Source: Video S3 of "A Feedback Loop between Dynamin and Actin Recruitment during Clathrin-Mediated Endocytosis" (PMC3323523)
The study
The authors use live total internal reflection fluorescence microscopy of NIH-3T3 mouse fibroblasts to study how dynamin, the actin cytoskeleton and N-BAR proteins are recruited during clathrin-mediated endocytosis.

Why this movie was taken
To watch dynamin in one cell before, during and after acute actin disruption. Left panel (TfR7): transferrin receptor tagged with pH-sensitive pHluorin, showing only the images taken at pH 7.4; spots mark clathrin-coated structures at the adherent cell surface. Right panel (Dyn1): wild-type mouse dynamin1-mCherry in the same cell. The bath alternates between pH 7.4 and 5.5. In a typical experiment the cell is perfused with DMSO vehicle for about 13 min, then 2.5 µM latrunculin-B (which blocks actin dynamics) for about 26 min, then vehicle again for about 13 min; exact switch times for this cell are not stated. The printed clock runs from 0 to 51 min. No scale bar is given.

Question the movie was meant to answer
Does acute actin disruption alter dynamin1 at coated structures, and does anything change after washout?

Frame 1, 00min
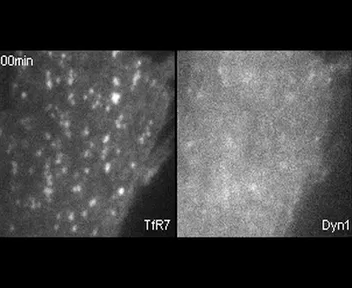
This fibroblast is taking up transferrin receptor by clathrin-mediated endocytosis across the membrane pressed against the glass. Clathrin and adaptors gather the receptor into coated structures. The membrane beneath them bends into pits, and dynamin, a GTPase recruited largely through SH3-domain partners such as the N-BAR proteins, assembles around the narrowing neck and helps cut it. From other work, dynamin typically arrives in a burst near scission, often with a burst of actin polymerisation. Latrunculin-B sequesters actin monomers, so it will test whether dynamin needs actin dynamics to arrive, or to act and leave. Scission itself cannot be read here, because the pH 5.5 images that would isolate sealed vesicles are left out.

At time zero, presumably in vehicle, the cell holds many receptor clusters, unevenly bright and sometimes in short rows, over a dimmer haze of unclustered surface receptor that reaches the cell margin. The brightest are probably larger or clustered structures. Dynamin1 is mostly diffuse, consistent with a large cytosolic pool near the membrane, with only a few faint concentrations. Most coated structures therefore carry little detectable dynamin at this instant, as expected if recruitment is brief and unsynchronised, though the high diffuse signal could hide weak spots.

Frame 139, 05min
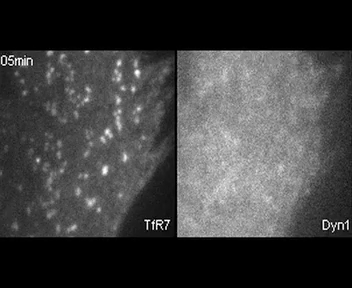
Coated structures keep forming, changing and disappearing while dynamin1 visits them in many short bursts, which is how a working endocytic system should look in what is presumably still vehicle. Many receptor clusters fade or are replaced within a minute or two, yet the population persists. Loss of a cluster could mean internalisation, disassembly or movement, and receptor signal alone cannot distinguish these.

Some sites are more durable. The brightest cluster stretches and resolves into smaller ones during the first two minutes, and by about three minutes clusters occupy a broken row that still stands at five. New structures probably form repeatedly at favoured sites, perhaps along tracks set by cortical actin or adhesions, though splitting or sliding of existing clusters could contribute.

Dynamin1 bursts are small against the large diffuse pool, but they are frequent: roughly 15 to 20 a minute across the field, most lasting about 20 to 30 s. About half land on a receptor cluster, several times more than chance. A fainter dynamin1 excess also sits over clusters between bursts. Frequent, short bursts above this low background are the baseline for the drug.

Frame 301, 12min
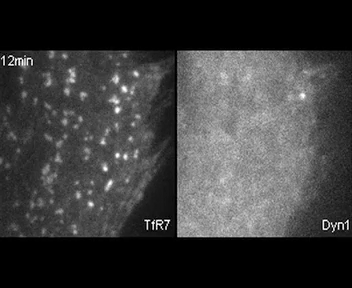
Endocytic turnover continues through what is probably the last of the vehicle period. Coated structures still appear and disappear within a minute or so, while some sites near the margin carry receptor clusters in nearly every view. The row seen at five minutes becomes more broken, and clusters grow elsewhere, so favoured sites last for minutes but are not fixed.

Dynamin1 keeps bursting at about 16 sites a minute, and just before twelve minutes the strongest burst so far begins near the margin. It lands on a compact receptor cluster, which fades almost to nothing as dynamin1 rises over about 20 s. Receptor lost as dynamin peaks is what a pit pinching off would produce, although disassembly is not excluded and scission itself is not seen. Dynamin1 is still at this site at twelve minutes, so whether it leaves promptly remains to be seen.

The cell margin draws inward, losing about a fifth of the area it covered along its upper part, deepening a notch and leaving thin strands, probably retraction fibres. This begins before the usual switch time, so it is normal edge remodelling rather than early actin loss.

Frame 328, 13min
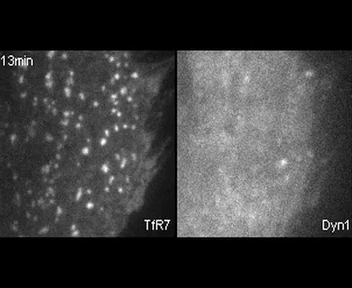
Dynamin1 still comes and goes, which answers the question left at twelve minutes: the compact spot near the margin is lost well within a minute, so it was a brief recruitment and not retained dynamin. By thirteen minutes a new spot appears deeper in the cell, close to a bright, persistent receptor cluster, and a weaker one lies near a cluster at the upper margin. Both fit dynamin gathering at individual pits, although scission remains unseen.

Receptor clusters are remodelled at different rates. A bright pair near the margin dims and is replaced by smaller, shifting clusters, and an elongated cluster breaks into weaker pieces. Meanwhile a short arc of clusters assembles nearby and another cluster brightens, while one bright neighbour stays throughout. The fragmentation could be pits leaving a larger clathrin patch one at a time, or the patch simply splitting.

This is about the usual time of the switch to latrunculin-B, but neither dynamin nor the margin yet shows a clear drug response.

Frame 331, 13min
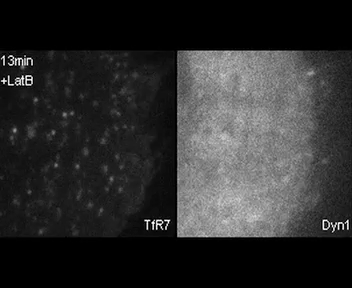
Latrunculin-B is now marked as entering the bath, but the cell shows no clear actin-dependent response yet. The receptor signal falls almost everywhere at once, in both the clusters and the diffuse surface pool at the margin. Endocytosis cannot clear a whole membrane that fast. Because pHluorin is quenched by acid, the likely cause is that the bath was not fully back at pH 7.4 around the solution switch. Dynamin1-mCherry keeps its broad signal, which argues against the cell leaving focus.

The dimming is uneven: the brightest clusters, including those in the arc, become faint at their old sites, while a few formerly weak or inconspicuous spots now stand out. Those could be receptor in sealed vesicles shielded from acid, but one view cannot establish scission.

Dynamin1 leaves the deeper site, another brief recruitment. The spot at the upper margin remains, making it a useful one to follow for retention as actin is lost.

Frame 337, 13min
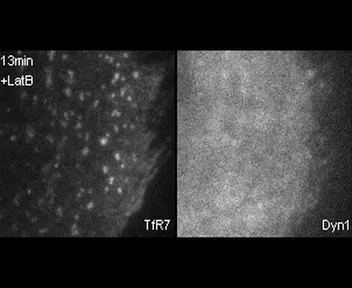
The cell's surface receptor becomes partly fluorescent again well within a minute, supporting incomplete return to pH 7.4 rather than endocytosis or receptor loss. Clusters brighten together at their old sites, and the diffuse surface pool and thin marginal strands become visible again, though at only about 60% of their level before the switch. So most coated structures survived the solution switch, and the margin's sharper outline is not new protrusion.

The spots that had stood out while surface receptor was dim behave differently. A deeper pair stays visible through the dim period, then becomes weak as its neighbours recover, and another such spot fades earlier. This fits receptor in sealed compartments that acidify or leave the evanescent field, but scission remains unproven.

Dynamin1 stays at the upper-margin site but weakens, while other faint concentrations come and go elsewhere. One lingering spot is not yet evidence of retention. Latrunculin-B has probably had too little time to disrupt actin fully, and dynamin shows no general accumulation.

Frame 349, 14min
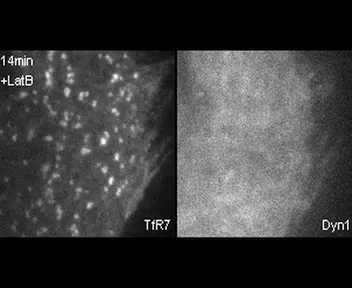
Dynamin1 leaves the upper-margin site, so there is still no sign that losing actin traps it there. Its spot holds briefly, weakens and is gone by fourteen minutes, after a visit of a little over a minute, while the receptor cluster beneath it remains. That cluster fails to brighten as strongly as its neighbours, perhaps because a pit carried off some receptor, though scission is not shown. A faint new dynamin spot now coincides with another cluster deeper in the cell, so recruitment probably continues.

Receptor clusters and the diffuse surface pool brighten together, mostly in one late step that returns the diffuse pool to its level before the switch, with no matching rise in dynamin1. This is too fast and widespread for receptor delivery and fits full return to pH 7.4.

Most coated structures keep their positions. One elongated cluster becomes more compact before the general brightening, and a small ring of clusters becomes clearer nearby, so local remodelling probably continues. The marginal strands persist, without clear collapse.

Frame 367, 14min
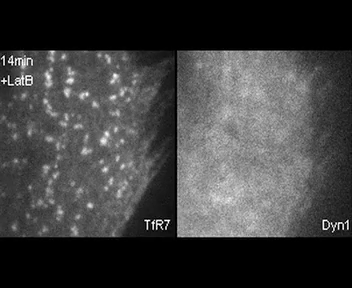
The coated structures are now changing more slowly than the bath swings of the last few intervals, and most hold their places. The curved row deeper in the cell stays intact, with its members brightening and dimming individually. Near the margin, a few strong clusters weaken while their neighbours stay bright. Such local loss cannot come from bath pH, which would affect every cluster; it fits receptor leaving in pits or local disassembly, so turnover probably continues under latrunculin-B.

Dynamin1 loses the faint deeper spot noted before, another short visit, and its bursts become scarcer, with no strong one in this interval. A broader, weak concentration lies lower in the cell, over a small group of receptor clusters, and recurs through most of this interval. It is too diffuse and brief to call retention, but is worth following.

The diffuse surface receptor climbs about 30% above its level before the switch within three quarters of a minute. Dynamin1's diffuse signal does not rise with it, so the membrane has not simply moved closer to the glass. More receptor may be staying at the surface as uptake slows, though a slightly different bath pH could add to so fast a rise. The marginal strands fan out more visibly, but the cell body has not collapsed.

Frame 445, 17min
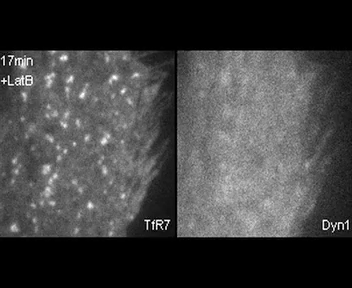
Latrunculin-B now appears to be taking hold: dynamin1's brief bursts become rare, about a quarter of their number in vehicle, and strong ones almost vanish. Dynamin's diffuse pool falls by less than a tenth, so loss of protein or focus would not explain this. Recruitment at pits probably needs actin dynamics, or so few pits now reach the stage that recruits dynamin.

Coated structures turn over more slowly. Many clusters near the margin fade, the curved row breaks up and new clusters brighten elsewhere, but about three quarters of the clustered area is still occupied two minutes later, against a little over half in vehicle. The diffuse surface receptor keeps rising, as expected if less is taken up.

Dynamin1's broad concentration lower in the cell weakens after about sixteen minutes but does not vanish, while the receptor clusters under it grow.

The marginal strands, already present in vehicle, separate into finger-like fibres with gaps between them, and cytosolic dynamin1 faintly outlines them. The edge had been drawing in since the start and its main front now barely moves, so actin loss may have sharpened the strands without having begun the retraction.

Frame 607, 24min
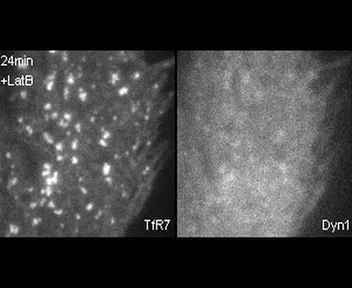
Coated structures are now accumulating and lingering, as expected if actin loss slows their clearance. Over seven minutes, many receptor clusters brighten and enlarge at fixed sites, by about a quarter in area on average: a central pair lasts throughout, a lone cluster below it strengthens, and a group deeper in the cell packs into a dense patch. Diffuse receptor falls slightly meanwhile, so bath pH is an unlikely cause. In Swiss 3T3 fibroblasts, latrunculin-A likewise freezes large clathrin plaques for more than 20 minutes while ordinary pits keep their normal lifetime (PMC2731173). Small clusters still appear near the margin here, so assembly has not stopped.

Dynamin1 behaves in two ways. Its brief bursts stay rare, about five a minute with almost no strong ones. Yet it gathers weakly and steadily over the dense patch from about 19 minutes and is still there at twenty-four, when fainter concentrations also match the central pair, the cluster below it and some upper clusters. Dynamin therefore still reaches coated structures, but lingers at a low level where it used to burst and leave. Several pits in one patch could sum to this signal.

The marginal strands persist without collapse of the cell body.

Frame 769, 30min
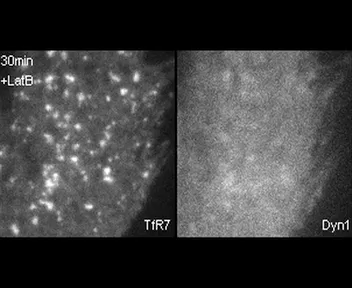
Under latrunculin-B, the coated structures stop growing but remain long-lived, so the accumulation noted at twenty-four minutes has levelled off. The lone lower cluster persists for all six minutes, stretching and dividing into a close pair. The central pair merges briefly, then thins into a chain of smaller clusters by about twenty-eight minutes, and the dense patch survives but loosens. Without actin dynamics, large clathrin patches may be left in place while parts split off or slowly lose receptor. Smaller clusters still come and go, so turnover is not fully blocked.

Dynamin1 bursts are now at their rarest, about two a minute, a small fraction of the vehicle rate. What remains is a faint, steady excess over the dense patch and the lone cluster. Dynamin can therefore reach lasting structures in the drug, but it seldom assembles and departs there as it does at a finishing pit. Over the central pair it becomes hard to detect as the receptor clusters shrink, so its signal may partly reflect how many pits a site holds.

The marginal strands persist, and the cell stays spread.

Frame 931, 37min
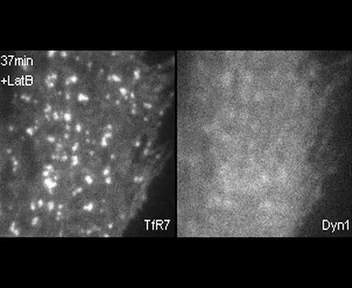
Seven more minutes without normal actin dynamics leave the endocytic system able to build coated structures but slow to clear the large ones. The dense receptor patch lasts throughout, its lower part becoming compact and bright beneath a loose ring of smaller clusters, and the close pair persists although its lower member shrinks. Below the patch, an elongated cluster separates into a row of discrete spots, probably as a clathrin patch splits or loses pieces. Between the patch and the pair, a new cluster emerges at about 34 to 35 minutes, brightens within roughly a minute and remains, so assembly does not require normal actin turnover.

Dynamin1 stays weakly over the dense patch and the pair, and it joins the new cluster almost as soon as receptor does, by about 35 minutes, then stays with it. Dynamin can therefore reach a structure formed in the drug, not only those left from before it. But it arrives as a low, lasting signal, and brief bursts across the cell remain about a quarter of the vehicle rate. Nearby pits could still sum to these faint signals, and scission remains unseen.

The marginal strands persist, with gaps between them, and the cell stays spread.

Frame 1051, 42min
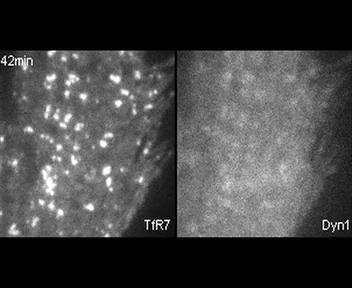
Latrunculin-B is now leaving the bath: its label is gone by 40 minutes, but the endocytic system has not visibly reset. Dynamin1 bursts stay as rare as in the drug, with none of the strong kind. The dense patch persists and becomes a longer, knotted chain, and the close pair enlarges by 42 minutes. Actin monomers probably need time to be released and rebuild the cortical network, so large clathrin patches would not clear at once.

One change does follow the switch. The cluster that formed in the drug at 34 to 35 minutes stays bright until nearly 41 minutes, then fades over about a minute, leaving only faint receptor. Recovering actin could have helped clear it, but smaller clusters also disappeared in the drug. Elsewhere, an elongated cluster thins and resolves into a row of small spots, beginning before washout.

Dynamin1 weakens where that cluster fades, yet stays over the patch, the pair and some upper clusters. It therefore still follows lasting receptor structures, with no abrupt general release. The marginal strands remain, with gaps, so the edge has not re-spread.

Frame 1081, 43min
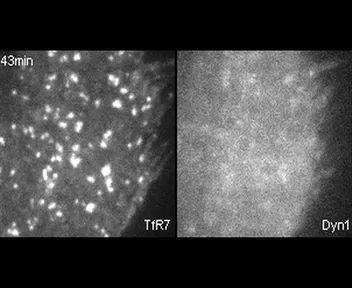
Dynamin1 bursts return abruptly, two to three minutes after the drug label went: about 19 a minute, strong ones included, against about four a minute in the drug. That is the vehicle rate, so whatever stopped dynamin from assembling at pits is reversible. Recovering actin is the likely cause; in a companion cell of this study, Lifeact-marked actin also brightened strongly within about two minutes of washout. Dynamin's diffuse signal rises as well, by little more than a tenth, too little to explain so many new bursts.

The large coated structures begin to be remodelled faster, though unevenly. Over about a minute the dense patch loses roughly a quarter of its receptor and its knotted chain thins into a broken arc of weaker spots. Meanwhile the close pair below the central sites enlarges until its members nearly join, and several small clusters appear or strengthen, some deeper in the cell. Local losses beside local gains cannot be a bath pH effect.

Dynamin1 remains over the pair, where it brightens, and over several upper clusters, so the lingering kind is not released. It also gathers faintly over the central pair, then fades while receptor remains.

Late in the interval, membrane begins to fill gaps between the marginal strands, possibly the first re-spreading as actin recovers.

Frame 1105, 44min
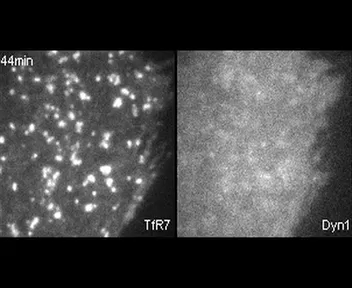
The cell is probably rebuilding its edge as actin recovers: along the upper margin, dynamin1's diffuse cytosolic signal fills the spaces between strands and advances as a broad lobe over successive views. This strengthens the tentative re-spreading seen in the last interval. The lower margin keeps its separate strands, so recovery is local.

Large coated structures continue to break up piece by piece. The upper central cluster stretches toward its lower neighbour, forms a thin chain, then loses most of its receptor while the lower part remains. The close pair separates again. The dense patch does not keep shrinking, however: its arc becomes a ring, then two short rows of spots. Small clusters also appear around the pair, so assembly continues. Returning actin may aid this remodelling, but the drug period showed similar splitting.

Dynamin1 bursts continue at the restored rate of about 20 a minute. One brief rise peaks over the pair early in the interval, then weakens, and dynamin1 gathers late at a neighbouring cluster that is enlarging. Short recruitment is thus back to normal while faint dynamin1 still marks the large structures; scission remains unseen.

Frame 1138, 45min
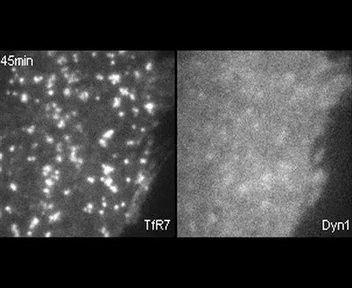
As actin recovers, the fibroblast keeps taking its large coated structures apart piece by piece, now at several sites within about a minute. The close pair loosens into a chain of smaller spots. An elongated cluster deeper in the cell becomes compact, then shrinks to a small remnant, and the clusters just below the dense patch fade into weak pieces. This fits pits leaving or patches breaking up with help from returning actin, but scission remains unseen. The dense patch again holds on as a knot of spots, while the central site gathers into a brighter bar, so clearance is still uneven.

A diffuse puff of receptor appears briefly deeper in the cell and is gone within one or two views. It is probably a recycling vesicle fusing and its receptor spreading into the membrane, though one such event is weak evidence.

Dynamin1 bursts hold at about 20 a minute across the cell, the vehicle rate, while its fainter lasting signal stays around the pair and fades over upper clusters. Its cytosolic signal follows the upper margin as it spreads further, while separate strands remain lower down.

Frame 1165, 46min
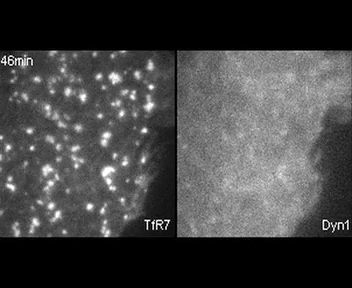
The fibroblast keeps re-spreading locally while its coated structures are trimmed piece by piece. Along the upper margin, a lobe carrying both diffuse surface receptor and cytosolic dynamin1 pushes outward into formerly bare space. The match between the two supports real protrusion, probably driven by recovering actin assembly. Strands persist lower down.

The central bar holds its length for most of the interval, then loses its outer end in one quick step and becomes a short pair. Dynamin1, weak there throughout, looks clearest just beforehand, as expected if a pit left the end of a larger patch, but scission is unseen and the signal is near noise. A curved chain deeper in the cell also breaks into separate spots, with a brief dynamin1 spot among them.

Clearance remains selective: the upper member of the close pair grows into a thick, bright arc and keeps faint dynamin1, while a nearby diffuse cluster condenses into a compact spot. Assembly and removal thus run side by side, with no general dynamin1 release.

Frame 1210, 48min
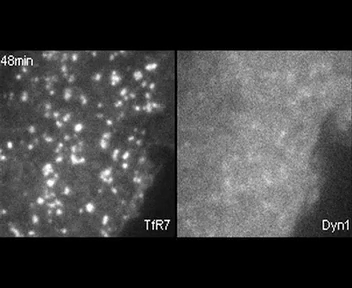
As actin recovers, the fibroblast continues to spread at its upper margin and to rework its large coated structures. Diffuse receptor and cytosolic dynamin1 together advance into the notch beside the upper lobe, and small receptor clusters now reach outward near this edge, so coated structures probably form or extend in re-spread membrane. Lower down, strands still show but merge into a more continuous fringe.

The thick arc and its tail keep their receptor for about a minute, then shrink into a compact group of weaker spots. Below the dense patch, clusters gather into a ring that soon scatters into small pieces. Meanwhile, a loose chain nearby consolidates into a bright hook, so patches also grow or fuse.

Dynamin1 is very active, with about 25 bursts a minute, many of them strong. It stays faintly over the arc until that breaks up, then weakens there. Over the central pair it rises and peaks, and within about 15 s the pair loses roughly a third of its receptor, which fits a pit leaving, though scission is unseen. A newly brightened cluster deeper in the cell carries faint dynamin1. Washout has therefore brought back bursts that can be followed by receptor loss.

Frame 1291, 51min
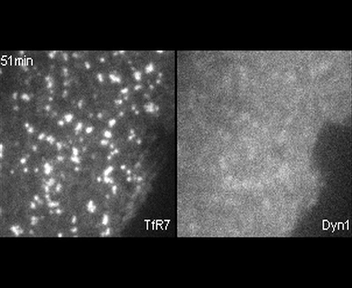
In the final three minutes the fibroblast keeps reworking its coated structures and still has not cleared its largest ones. The bright hook pulls into a short bar, then a compact knot that stretches into a small chain. At the former close pair, a ring splits into two parts, and its upper part elongates and rejoins the lower. A nearby pair merges, then thins to weak pieces. A new cluster appears beside an existing one at about 50 minutes and persists, so assembly continues; scission remains unseen.

Edge recovery is uneven: the narrow cleft fills while the neighbouring lobe draws back slightly, leaving a broad, blunt notch. Fine strands persist lower down.

Dynamin1 keeps bursting at close to the vehicle rate, with several strong bursts early in the interval, some on clusters that then lose receptor. It also remains faintly at the pair, dense patch, hook and several compact clusters. Overall, actin disruption did not keep dynamin1 away from coated structures, but it suppressed the brief bursts while structures grew and lingered. Washout restored the bursts within three minutes and turnover in part, although clusters still cover about half as much area again as at the start.

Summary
The fibroblast gathers transferrin receptor into clathrin-coated structures. From other work, dynamin bursts at pit necks near scission (PMC6773865), often alongside actin polymerisation.

From 0 to 13 min, small receptor clusters turned over while dynamin1 made about 16 to 20 brief bursts a minute above a large diffuse pool. The receptor dimming as latrunculin-B entered at 13 min was probably incomplete return to pH 7.4. From about 14 to 17 min, dynamin1 bursts fell to about a quarter or less and stayed rare until 42 min, while diffuse surface receptor rose. Coated structures grew and lingered: about 84% of clustered area was still occupied two minutes later, against 53 to 61% in vehicle. A new cluster still formed at 34–35 min. The margin had been retracting since the start, and its strands became sharper in the drug.

The drug label was gone by 40 min. At 42–43 min dynamin1 bursts returned to the vehicle rate, the upper margin began to re-spread and large structures split and regrouped, though they were still abundant at 51 min. Scission was never directly visible.

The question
Yes. Latrunculin-B suppressed dynamin1's brief bursts, from about 16–20 to 2–5 a minute, and strong bursts from about 4–6 a minute to fewer than one. Both recovered abruptly two to three minutes after washout. Neither bleaching nor focus explains a loss that reverses while the diffuse pool changes by only about a tenth. Some bursts may have become too weak to detect rather than absent.

Dynamin1 was not excluded, however. A faint, steady signal stayed over large clusters, and joined the cluster formed in the drug by 35 min. Several pits summed in one structure could contribute. It is unlikely to be only receptor signal leaking between channels, because more than half of it remained when acid removed most receptor fluorescence.

Clusters lost about 49% of their receptor across a burst in vehicle, 25% in the drug and 43% after washout, in each case more than matched clusters without a selected burst (27, 7 and 15%). The few bursts left in the drug may therefore still remove receptor. Actin dynamics thus seem to help pits reach or complete the dynamin burst. This is one cell, and without the pH 5.5 images scission efficiency cannot be measured.

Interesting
1. The dense-patch region deep in the cell held two to three and a half times the average cluster density before, during and after the drug. This may be a lasting endocytic hot spot held by adhesions, substrate contact or long-lived clathrin. Confidence is moderate. Imaging clathrin with an adhesion marker, then releasing adhesions, would test it.

2. Dynamin1 bursts recovered within three minutes of washout, but clusters still covered about half as much area again at 51 min as at the start. Pits may regain dynamin quickly while enlarged patches clear slowly; in Swiss 3T3 cells, latrunculin-A froze plaques but not the turnover of ordinary pits (PMC2731173). In another cell of this study, cluster area doubled in the drug and partly fell after washout, so long imaging alone is an unlikely cause. Longer washout with an actin marker, plus a vehicle-only time course, would test this.

3. The upper margin re-spread beyond its starting position while strands persisted lower down and a blunt notch remained at 51 min. Local adhesion or Rac activity may set where protrusion resumes. Confidence in the uneven recovery is high, but low in the mechanism. Paxillin and Rac reporters, with local Rac activation, would test it.

